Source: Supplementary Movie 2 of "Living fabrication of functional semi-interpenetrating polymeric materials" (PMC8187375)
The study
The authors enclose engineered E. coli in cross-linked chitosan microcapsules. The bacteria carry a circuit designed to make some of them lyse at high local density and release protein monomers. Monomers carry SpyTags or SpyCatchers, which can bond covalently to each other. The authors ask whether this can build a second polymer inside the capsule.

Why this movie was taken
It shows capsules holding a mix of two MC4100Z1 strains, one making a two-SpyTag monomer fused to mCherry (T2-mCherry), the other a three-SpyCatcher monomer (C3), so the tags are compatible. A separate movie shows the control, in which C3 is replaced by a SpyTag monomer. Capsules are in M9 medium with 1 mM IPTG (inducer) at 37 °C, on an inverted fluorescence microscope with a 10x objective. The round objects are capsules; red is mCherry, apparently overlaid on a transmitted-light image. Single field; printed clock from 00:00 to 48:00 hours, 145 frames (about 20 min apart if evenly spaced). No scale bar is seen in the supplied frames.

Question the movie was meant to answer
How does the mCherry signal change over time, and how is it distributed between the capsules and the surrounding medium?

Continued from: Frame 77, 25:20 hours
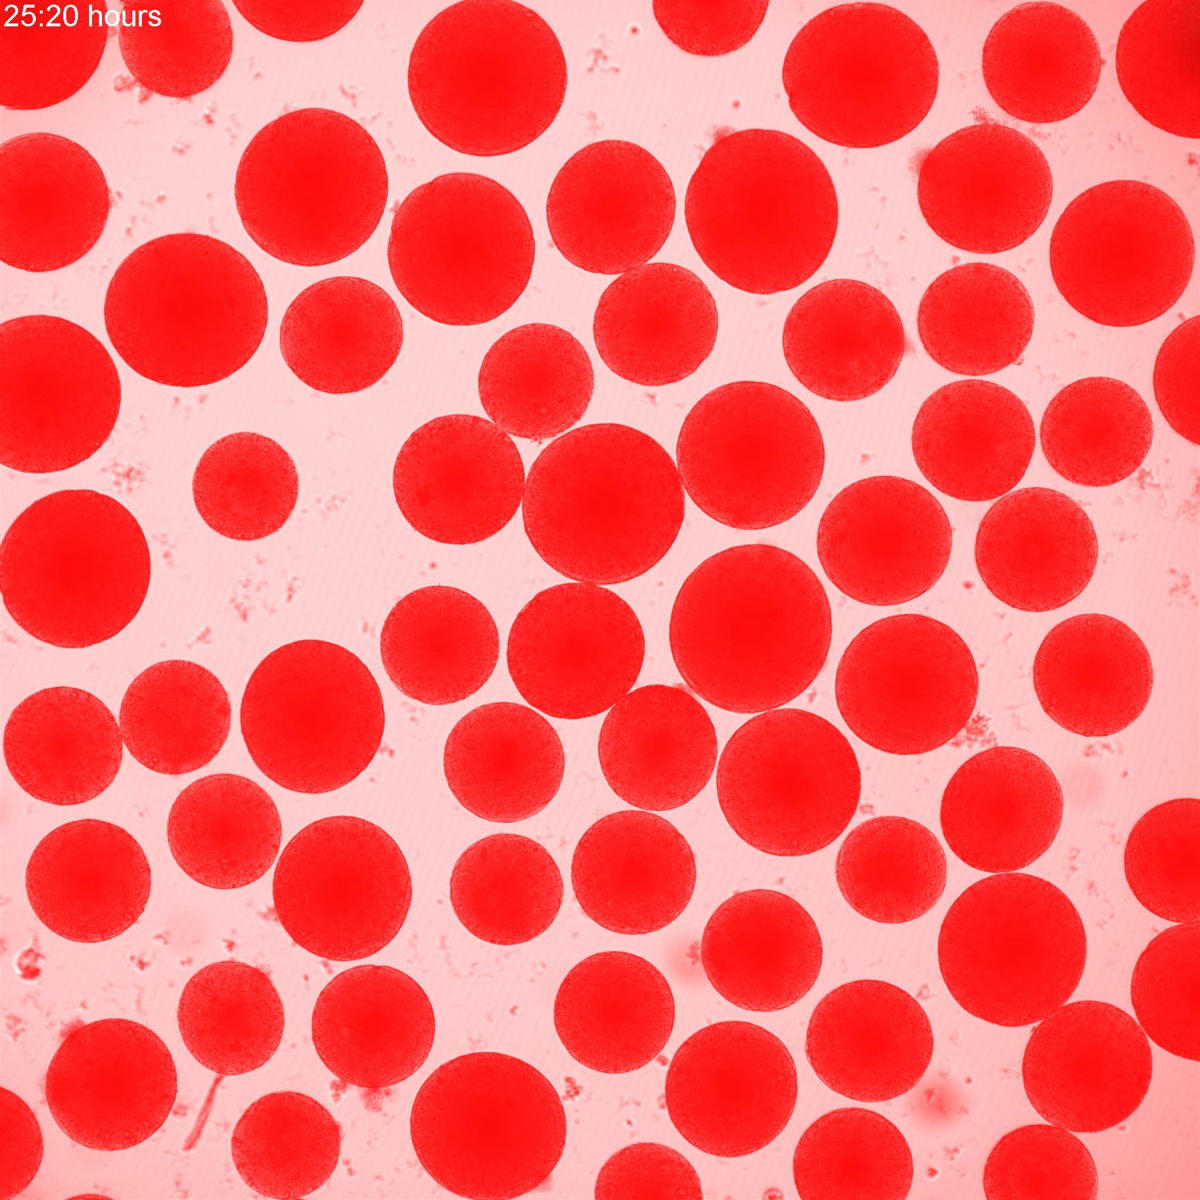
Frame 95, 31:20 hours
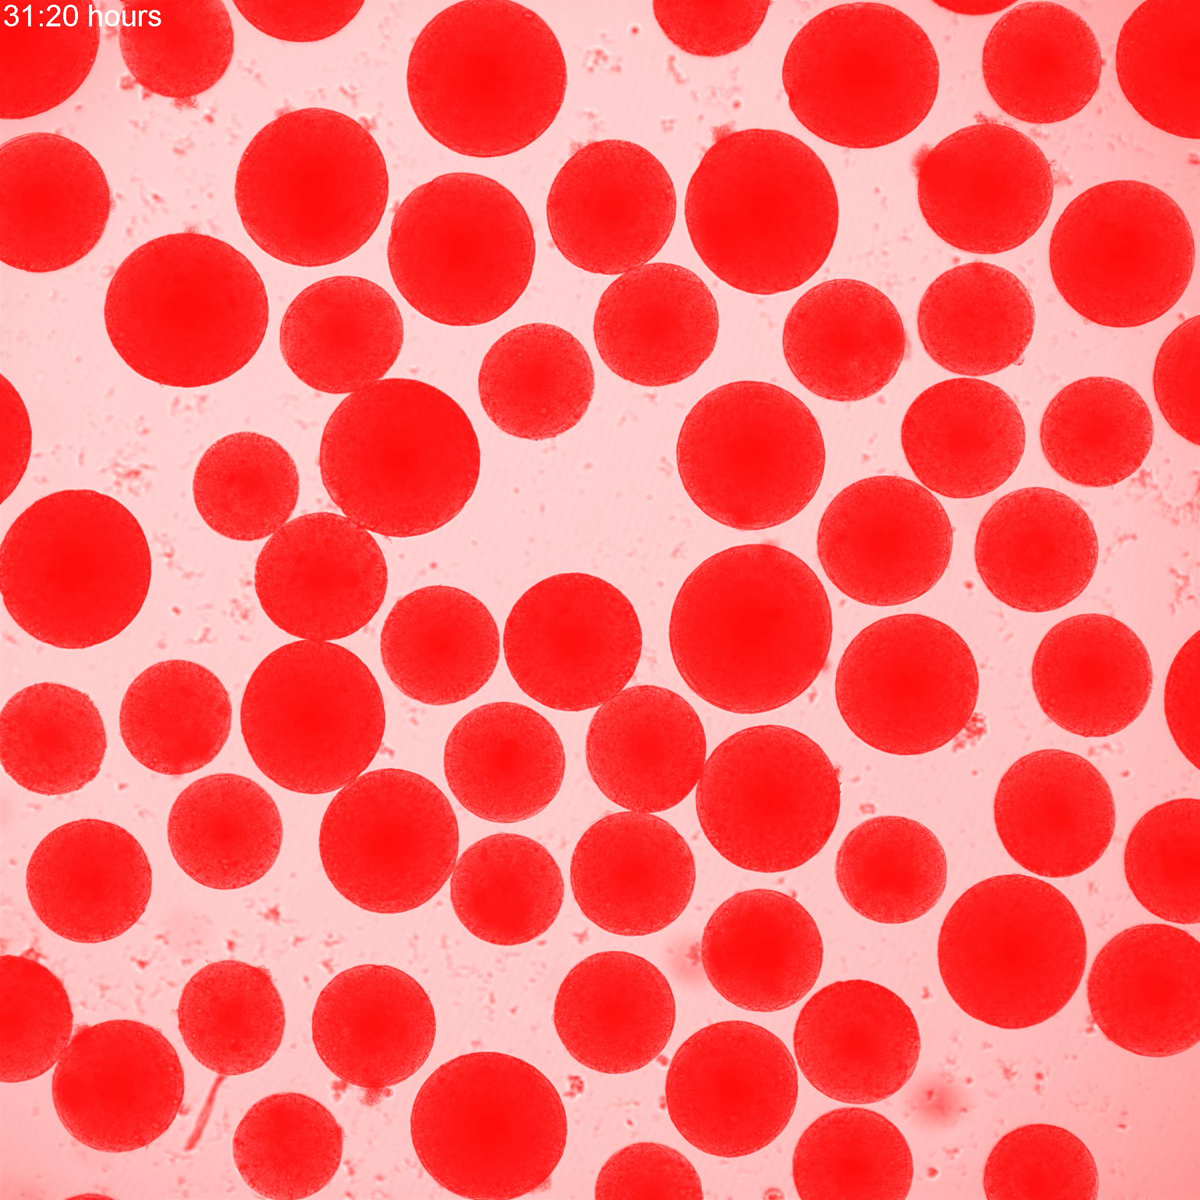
The last capsules that could report accumulation stop doing so: the dim corner capsules reach the display ceiling at about 26 to 27 hours, still rising as they approach it. From then on the movie cannot show whether T2-mCherry is gained, held or partly lost. It shows only that no capsule loses enough to fall visibly below the ceiling. The medium is equally unreadable, so the steady picture is not evidence of retention.

The capsules stay intact and their contraction has ended; diameters change by less than half a percent. Between 28:00 and 29:20, a large capsule and its neighbour leave their group and come to rest against other capsules, while many capsules stay in place. No strand or residue marks where they were, so no visible network was bridging or anchoring them. The neighbour carries a compact dark focus that changes position as it rolls, yet stays discrete; it is probably a dense colony trapped in the mesh.

The clumps outside increase by nearly half until about 30 hours and then level off. If they are escaped bacteria, their growth may be slowing as nutrients run down, but settling or drifting material could give the same pattern.

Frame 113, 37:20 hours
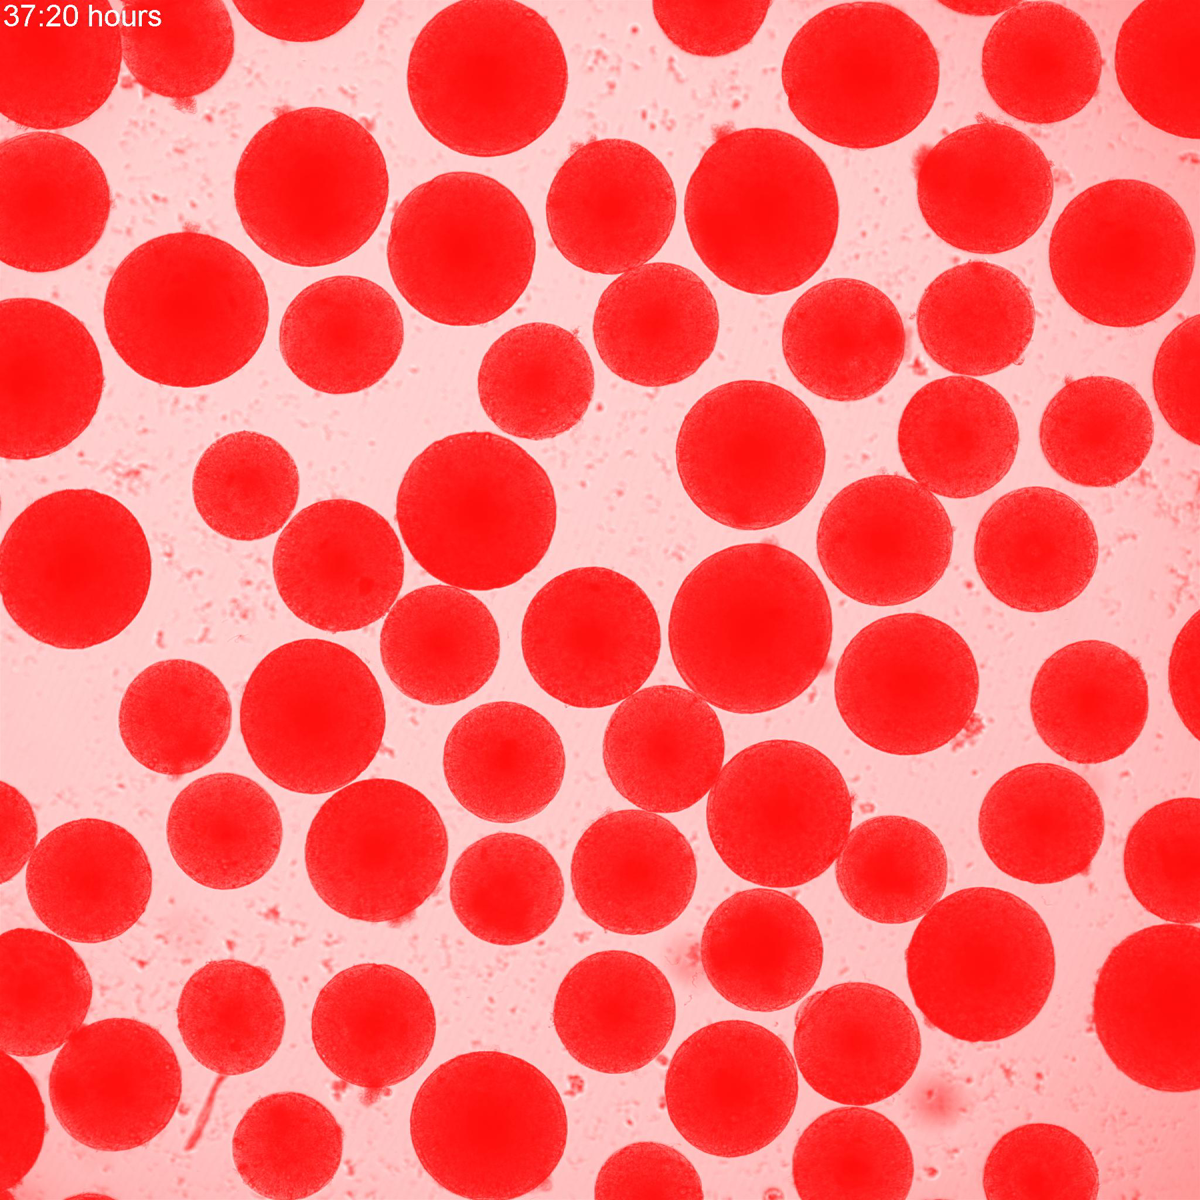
The capsules stay intact while the mCherry readout remains saturated, so these six hours say little about synthesis or retention. The signal never drops visibly in any capsule, which excludes only a large loss; T2 captured by C3, T2 inside intact cells, or a slow leak balanced by synthesis would all look the same. The medium, also at the display ceiling, cannot decide between them.

The mesh begins a slight re-expansion of about half a percent in diameter. This is probably a relaxation of the charged polymer as the local chemistry changes, though cells pressing outward could contribute.

The loose capsules move back and forth rather than settling. One large capsule advances toward the central group by 34:20, retreats by 35:20 and returns by 36:20, making and breaking contacts without deforming or leaving visible strands. Such reversals favour fluid motion or mechanical disturbance over attraction between capsules, and any SpyTag–SpyCatcher bonding is not fusing them. Many capsules stay fixed, probably because positively charged chitosan adheres to the chamber floor.

The outside clumps persist without obvious enlargement, so any escaped bacteria are probably growing little.

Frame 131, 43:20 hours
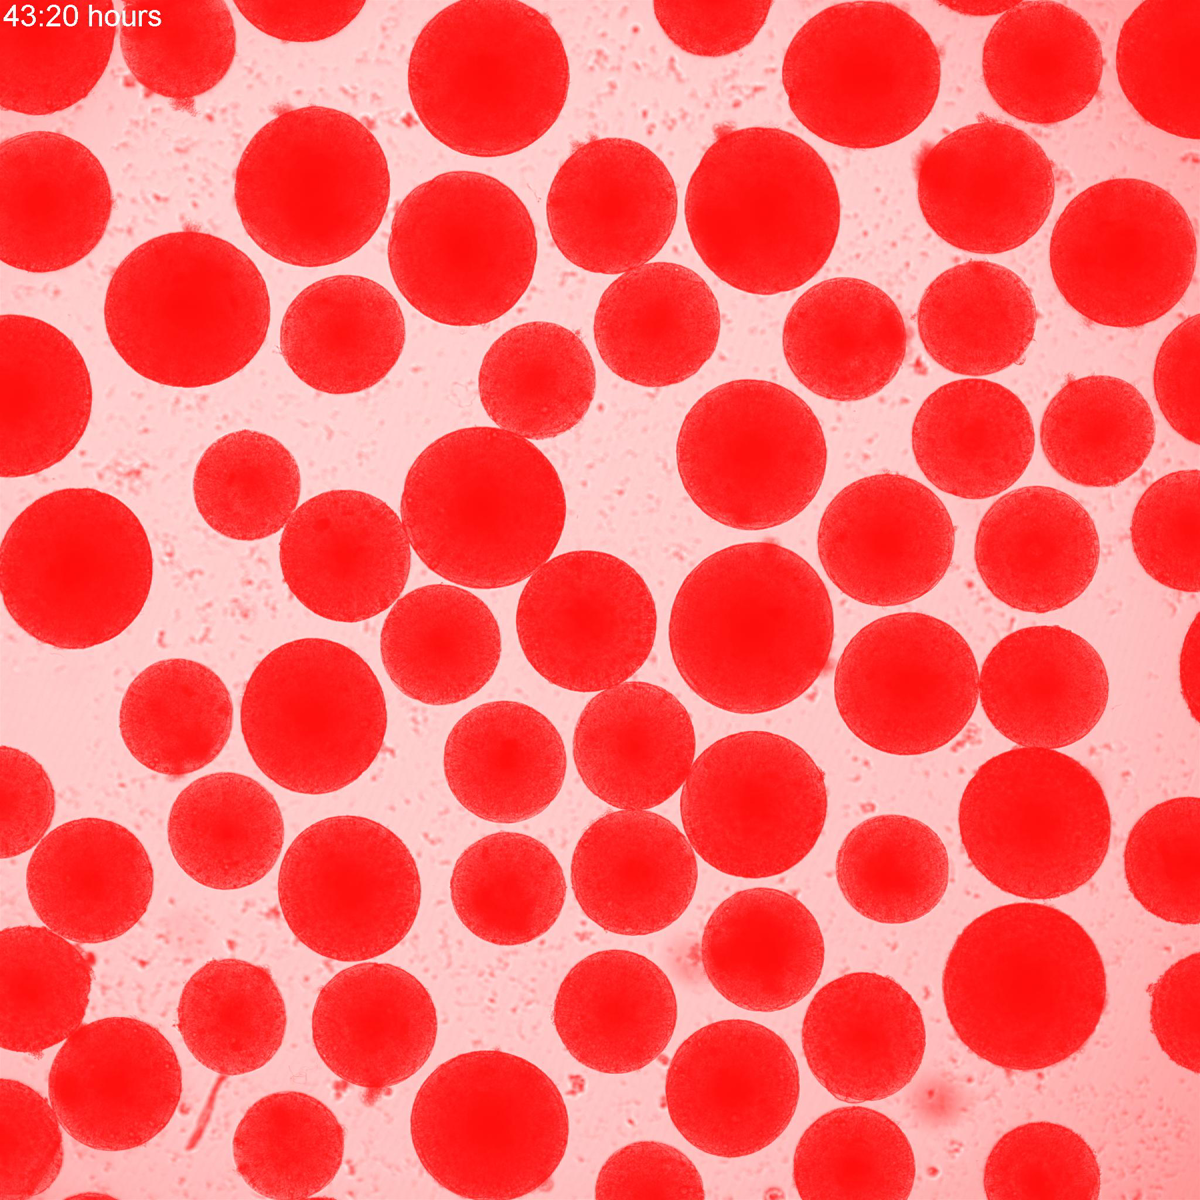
The capsules remain whole, and their mesh continues to relax slowly, gaining another 0.4% or so in diameter. The chitosan has therefore kept its integrity long after the cells' main burst of mCherry accumulation. The mCherry readout itself is uninformative here: capsules and medium both sit at the display ceiling, so a modest gain, loss or leak would not show. mCherry is a stable protein, so a signal that stays high need not mean that the cells are still active.

The loose capsules keep exchanging neighbours. By 40:20 a large capsule occupies the lower group beside a smaller one. They part by 41:40, touch again at 42:00 and are apart at 43:20, without stretching or leaving visible strands, so contact still does not lead to fusion. This capsule carries small clumps on its rim that travel with it. They are probably escaped bacteria or debris stuck to the charged chitosan, so some outside material is moved by the capsules rather than growing where it appears. Fine particles in the open medium also become somewhat more numerous.

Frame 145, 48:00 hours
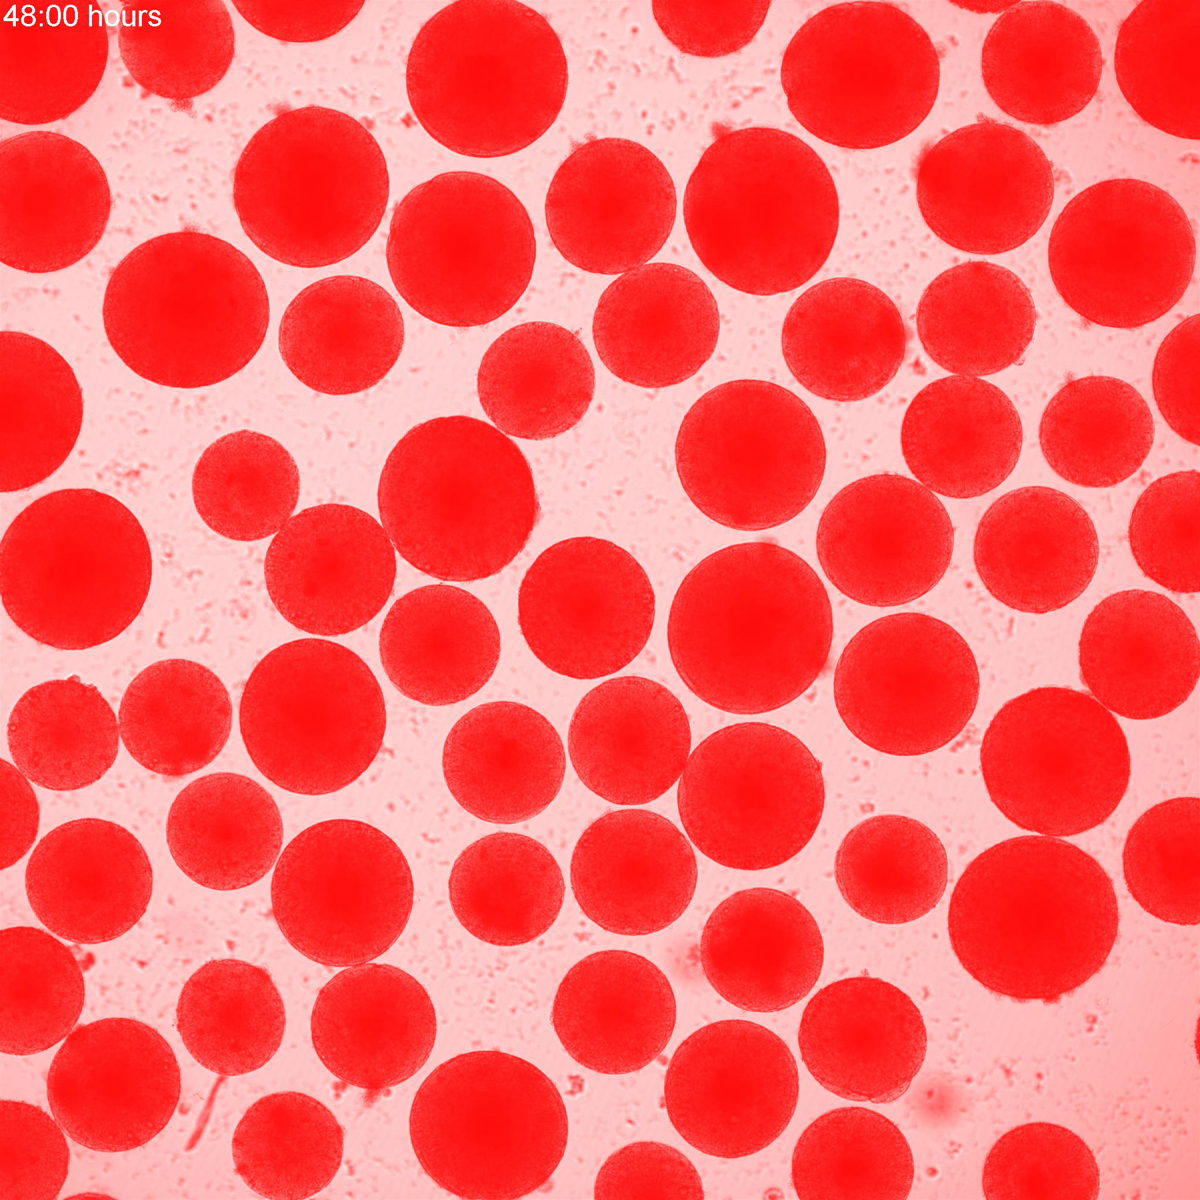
The capsules end the 48 hours whole, and none visibly dims or empties. That excludes only a large loss of T2-mCherry, because capsules and medium are both at the display ceiling. The mesh relaxes slightly further, ending nearly 2% wider than at its tightest but still about 7% below its starting diameter.

Mechanically, the capsules behave as separate bodies. Two large neighbours almost in contact at 43:20 are clearly apart by 45:00, meet again by 45:40, and touch at 48:00 without deforming or leaving visible strands. Any SpyTag–SpyCatcher bonding is therefore not joining them. Small clumps appear on the rims of the moving capsules, probably adherent bacteria or debris turning with them.

Overall, mCherry rises after a lag, climbs steeply until about 16 hours and continues more slowly in the dimmest capsules until they too saturate near 26 hours. While the medium could still be read, in the first 8 hours, it rose as much as the capsules, as unbound monomer escaping would do. Later capture by C3 in a second network is possible, but the saturated overlay cannot show it. Deciding needs the mCherry channel alone at an unsaturated setting, beside the non-binding control, and a biochemical test of cross-linking.

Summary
Each chitosan capsule is a porous chamber in which two *E. coli* strains grow and are designed to lyse partially when crowded. Released T2-mCherry and C3 could then bond through SpyTag and SpyCatcher into a second network within the mesh. At 00:00 nearly all capsules hold little mCherry. The signal turns up at about 2 hours and climbs in every capsule, fastest between about 11 and 15 hours; most capsules reach the display ceiling by 16 hours. The dimmest corner capsules keep gaining, more slowly and without a plateau, until they also saturate at about 26 hours. The medium gains as much signal as the capsules until it too reaches the ceiling, from about 4 hours in most of the field and about 8 to 9 hours at its dim edge. The capsules contract by about 9% in diameter, a third of it in the first two hours and the minimum at about 24 hours, then re-expand by nearly 2%. None visibly empties, and neighbours touch and separate without fusing. Individual cells, lysis and cross-links are not resolved, so the designed circuit and second network remain inferred.

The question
The movie answers the timing well and the distribution poorly. mCherry rises after a lag in all capsules (00:00, 06:00, 11:20) and never falls visibly through 25:20, 37:20 and 48:00. The strong capsule–medium contrast is not evidence of retention, because mCherry is added to a bright transmitted-light background that clips in the medium first. Where the medium can be read, to about 8 hours, it matches or slightly exceeds the capsules, and dark particles in it redden like the capsules to about 13 hours. Escaped monomer would explain this; a field-wide background rise or adsorption to the particles could too. In the SpyTag-only control movie, the medium is clearly brighter than the capsules at about 10 to 14 hours, as leakage predicts, but it later clips as well. Capsules here become much brighter than those in the control (at 16 hours, about twice the rise or more), which would fit capture by C3 if both movies share display settings and cell density. The authors title this movie immobilization by a semi-interpenetrating network; that is possible, but T2 inside intact cells would look alike. Unsaturated mCherry images and a cross-linking assay are needed.

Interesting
1. Clumps multiply outside the capsules from about 17 to 30 hours, fastest near 21 to 24 hours, and several enlarge in place; fine particles are widespread by 37:20 and 48:00. Escaped bacteria are plausible, with moderate confidence: an *E. coli* strain of the same background with a density-dependent lysis circuit escaped such capsules at about 0.2% in a day [PMC9256712]. Shed polymer or debris could look similar. Plating the medium, DNA staining and high-magnification imaging would distinguish them.

2. Capsule contraction starts before mCherry rises, slows after 13 hours and reverses slightly after about 24 hours. Capsules in the control movie also contract until about 20 hours, by about 16%, and then partly recover, so SpyTag–SpyCatcher bonding is not needed for either phase. The smaller contraction here could reflect a stiffening second network, or simply a different batch or cell load. I am confident in the timing but not the cause. Tracking pH, cell number and diameter together, with cell-free and uninduced capsules, would test it.

3. One capsule already holds an off-centre mCherry patch at 00:00. Its excess over the rest of the capsule stays constant for about 6 hours and then fades into the general rise, so it behaves less like a growing colony than like protein made before imaging or fluorescent debris; confidence is low. The control also has a bright focus from the start. Confocal imaging without IPTG, with the C3 strain labelled separately, would test this and show whether strain ratio varies between capsules.

